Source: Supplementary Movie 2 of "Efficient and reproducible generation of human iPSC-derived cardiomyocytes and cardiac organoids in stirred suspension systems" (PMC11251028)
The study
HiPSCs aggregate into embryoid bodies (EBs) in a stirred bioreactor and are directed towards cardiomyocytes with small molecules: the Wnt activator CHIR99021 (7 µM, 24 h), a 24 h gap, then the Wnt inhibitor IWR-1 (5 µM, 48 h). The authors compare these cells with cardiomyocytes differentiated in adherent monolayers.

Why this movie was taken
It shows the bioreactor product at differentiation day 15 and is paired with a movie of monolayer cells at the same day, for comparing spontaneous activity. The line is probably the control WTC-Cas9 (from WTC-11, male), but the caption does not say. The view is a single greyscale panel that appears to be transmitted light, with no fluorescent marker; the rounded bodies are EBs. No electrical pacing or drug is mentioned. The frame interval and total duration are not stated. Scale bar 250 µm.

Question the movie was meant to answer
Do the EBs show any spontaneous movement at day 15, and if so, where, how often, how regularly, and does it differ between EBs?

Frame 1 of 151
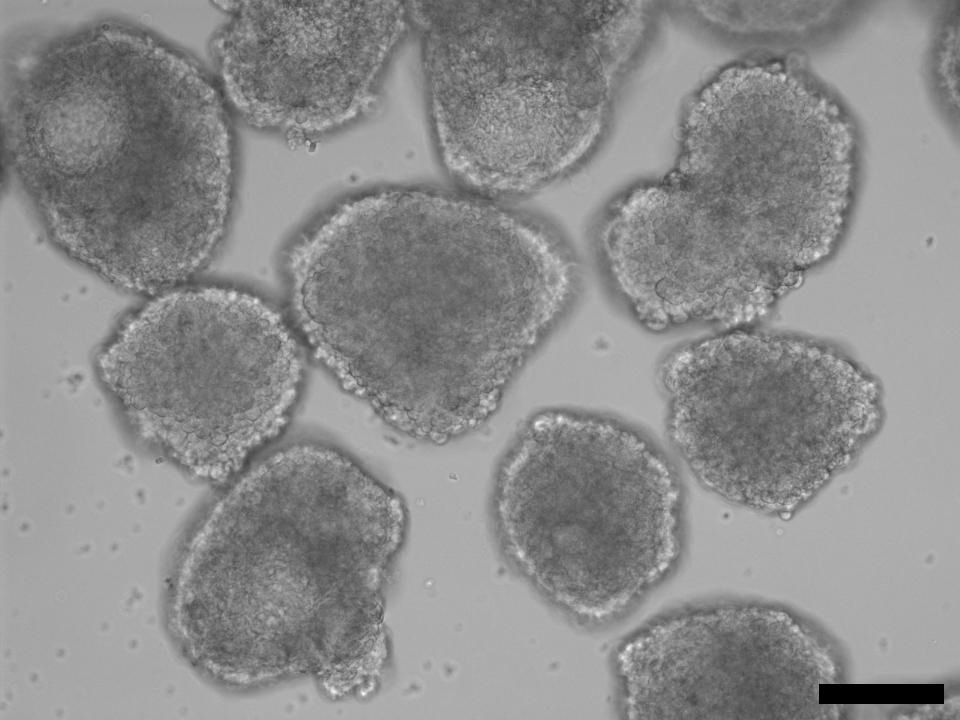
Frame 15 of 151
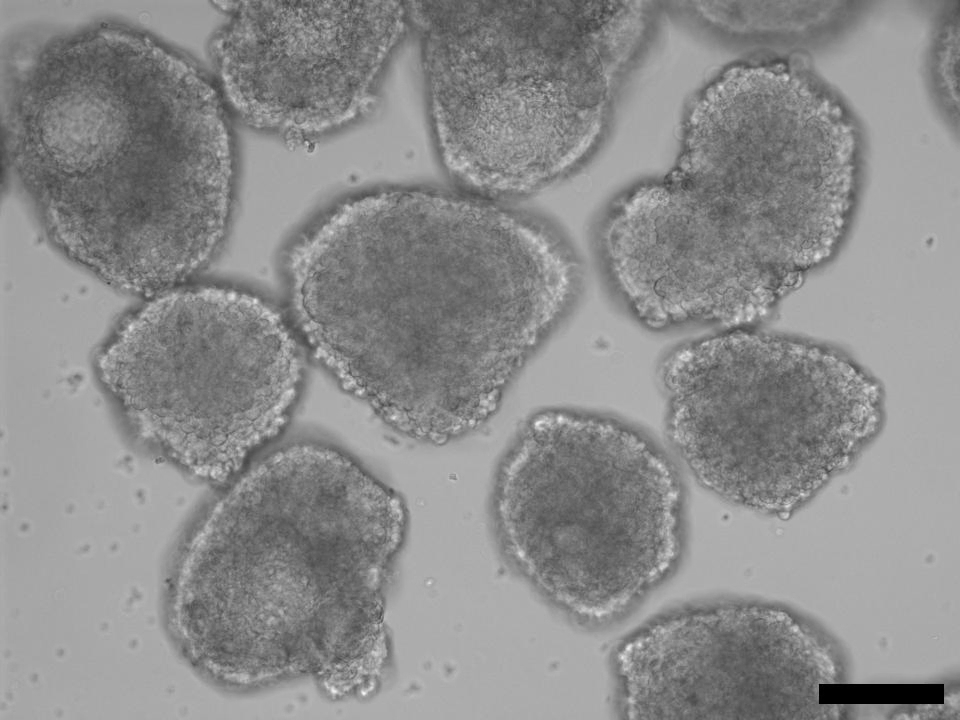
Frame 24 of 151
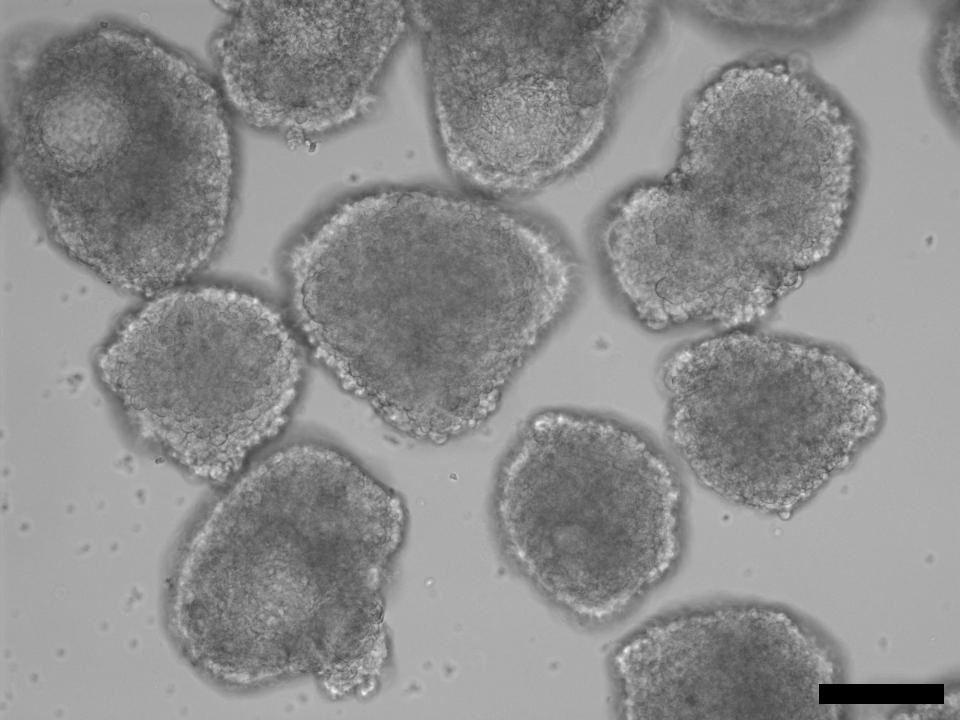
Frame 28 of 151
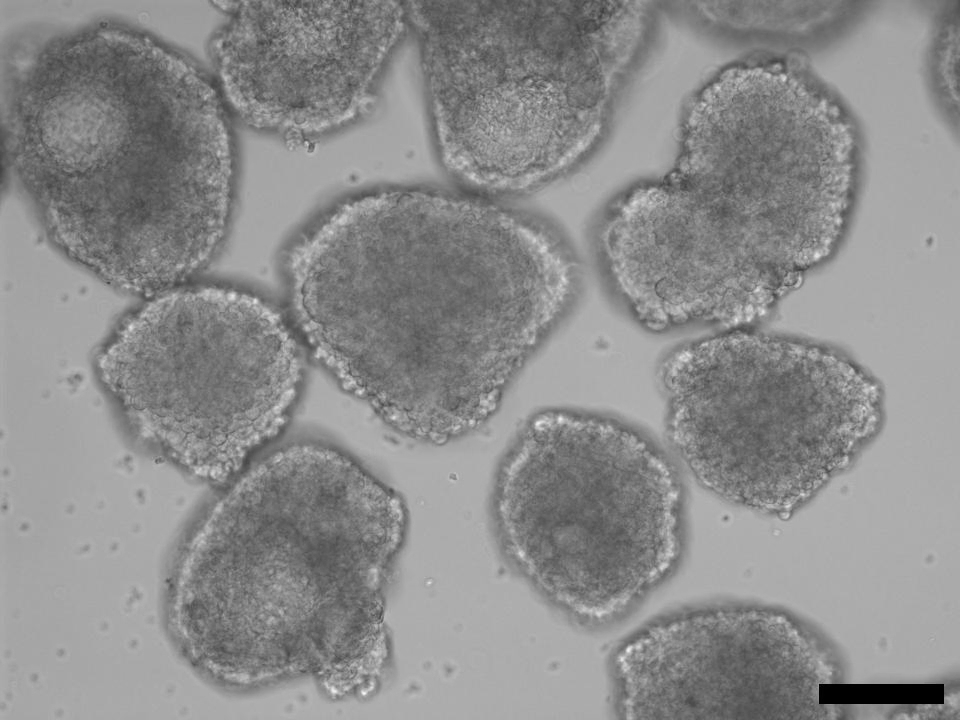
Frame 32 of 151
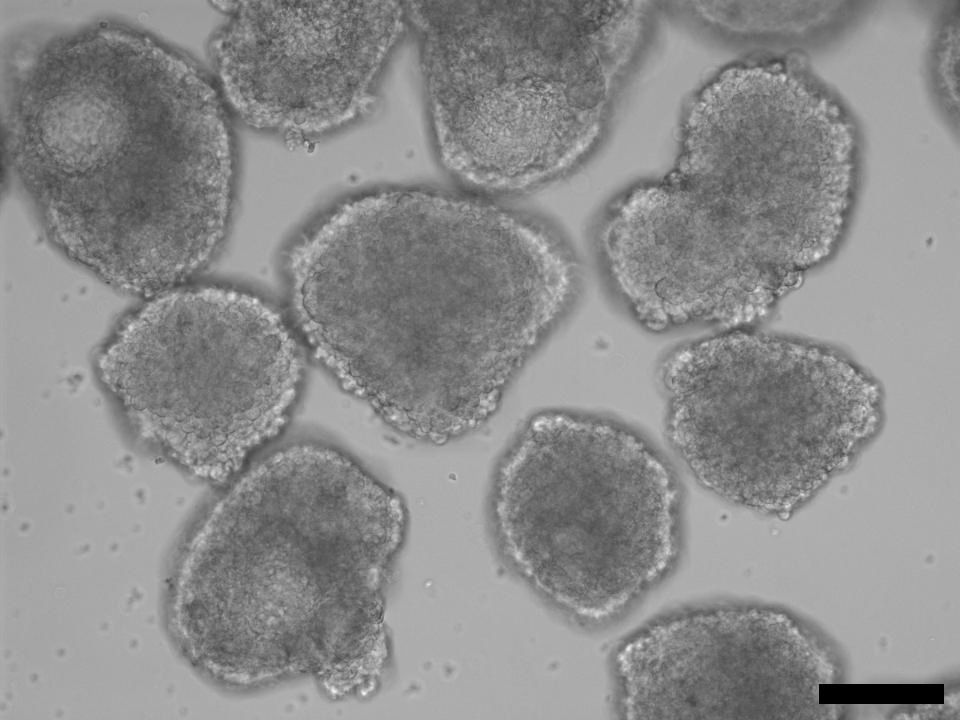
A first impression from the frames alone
The smaller upper-edge EB repeatedly contracts as its touching neighbour lets go. The smaller EB starts at about frames 4, 57 and 109. The EB with the pale zone starts at about 49 and 102, giving delays of 8 and 7 frames. It was already recoiling when the movie began and was settled by about frame 7. Its two complete beats last about 11 frames, so its earlier start is inferred near frame -4, which would give a third delay of about 8. The summary counts only two delays. The follower's onset also falls at the end of the leader's hold, just before or during recoil (57 against recoil at 57-60; 109 against recoil near 110), so release is a better-matched trigger than the leader's onset. Both have intervals of 52-53 frames, which no other EB shows. Hypothesis: the recoil stretches the follower and opens stretch-activated channels, or conduction through a thin contact is very slow. Because the periods match, the delays are not independent tests, and two clocks with the same period could look the same.

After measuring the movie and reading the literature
Two touching heart-cell clusters beat in sequence
In a short movie one lab-grown heart-cell cluster starts to contract 7-9 frames after the cluster touching it begins (2 of 2 measurable beats) and within about two frames of its letting go (3 of 3), but two clusters that do not touch also hold a nearly constant lag, so no trigger or coupling is shown.

No test that could show cause can be run here: the pair was not separated, paced, blocked or imaged for calcium or voltage, and at most three beats are available. What follows concerns one pair in one movie.

The first reader saw the small upper-edge embryoid body (EB) contract as its larger touching neighbour let go. That sequence is real. With translation and rotation removed, the larger EB (leader) begins to contract at frames 49 and 102 and is already contracted at frame 1. The smaller (follower) begins at 4, about 58 and 109. The lag from the leader's onset is 7-9 and 7 frames in the two measurable beats, and each of three follower onsets lies within two frames of the leader's release. Duplicated frames and a jump at 108->109 blur the last two events.

Release as the trigger is not supported, though not excluded. The follower starts before release in two of three events, only one with clean timing; in the second event release comes first. The follower's near edge is not consistently stretched beforehand, and larger stretches by a third EB near 19, 100 and 141 bring no immediate beat in three of three cases, one possibly refractory. That third EB is also a confound: it moves close to the second and third follower onsets.

The leader's upper and contact regions shorten late, after its middle. This falls in the same frame step as the follower's clear onset in two of three beats, one of them with a faulty timebase. A slow wave passing through both EBs could look like this, but active and passive shortening cannot be separated.

Coincidence remains likeliest. Beat intervals in the field run from 39 to 71 frames, and simulated independent EBs give a neighbouring pair with matching periods in 71% of fields, and matching timing as well in 20% (with assumed periods). The movie supplies a control: the left-middle EB and the body pulling the third EB do not touch, yet share a period and hold lags of 22, 21 and 20 frames. The left-middle EB does touch the leader and keeps its own rhythm. Against coincidence, the follower's agreement with release in three of three beats is not the usual outcome of that simulation.

None of four other movies shows a touching pair. The paper uses this movie only for beat frequency (Figs 1f, 5f). Delayed conduction between fused spheroids (PMC5929561) and mechanical synchrony under compression (PMC8313529) are known.

Verdict: sequence confirmed; release trigger not supported; coupling unproved.

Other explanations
1. Delayed electrical 1:1 coupling, about 30%. For: near-equal periods; the leader's upper and contact regions shorten late, near follower onset. Against: same frame step in only 2 of 3 events, one with a faulty timebase; active and passive shortening cannot be told apart; if playback is 15 frames/s (assumption), the lag is about 0.5 s against 5.9 ms across a muscle and 102 ms across a fibroblast spheroid in PMC5929561.

2. Recoil stretches and triggers the follower (first reader), about 7%. For: onset within two frames of release in 3 of 3; release came first in event 2. Against: follower starts first in event 1 (clean) and event 3 (uncertain by 1-2 frames); its near edge changes by +0.3, +0.3 and -0.5% before onset, so no consistent stretch; 0.6-0.8% stretches of that edge by the third EB at about 19, 100 and 141 gave no immediate beat in 3 of 3 (the one at 19 may have been refractory). Not supported, not excluded.

3. Another mechanical trigger, the leader's late squeeze or the third EB's movement, about 6%. For: third-EB movement lies near follower onsets 2 and 3. Against: absent in event 1, and its movements at 18-20, 25-27, 93-94, 140-142 and 147-148 trigger no follower beat.

4. Passive drag only, about 2%. Against: internal strain in the follower.

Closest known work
PMC5929561 (opened in part), nearest for delay: fused cardiac spheroids become one electrical tissue within 7 h, with 5.9 ms delay across muscle and 102 ms across fibroblasts. Same: sequential activation of joined spheroids. Differs: voltage mapping and stimulation, shorter delays.

PMC8313529 (opened in part), nearest for mechanics: two human hiPSC spheroids, not in direct contact, beat independently at 0.86 and 1.54 Hz and synchronise when compressed. Same: mechanical communication between aggregates. Differs: imposed compression.

PMC3123623 (opened in part): heart cells bridged by fibroblasts, delays about 0.7-11 ms. Differs: single cells.

Left as new: only a lag of several frames in one unperturbed pair. No paper on release of one aggregate triggering another was found in 7 searches.

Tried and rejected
My earlier reading that the follower always precedes release and matches the leader's late stage in all three beats did not survive the recheck: event 2 goes the other way and event 3 spans a timebase jump. Whole-ROI displacement mixed beats with drag; replaced by rigid-motion-removed strain. Divergence maps were too noisy to place the follower's start site. Kymographs agree with the events. Motion measurement on Movies 5 and 10 gave no result.

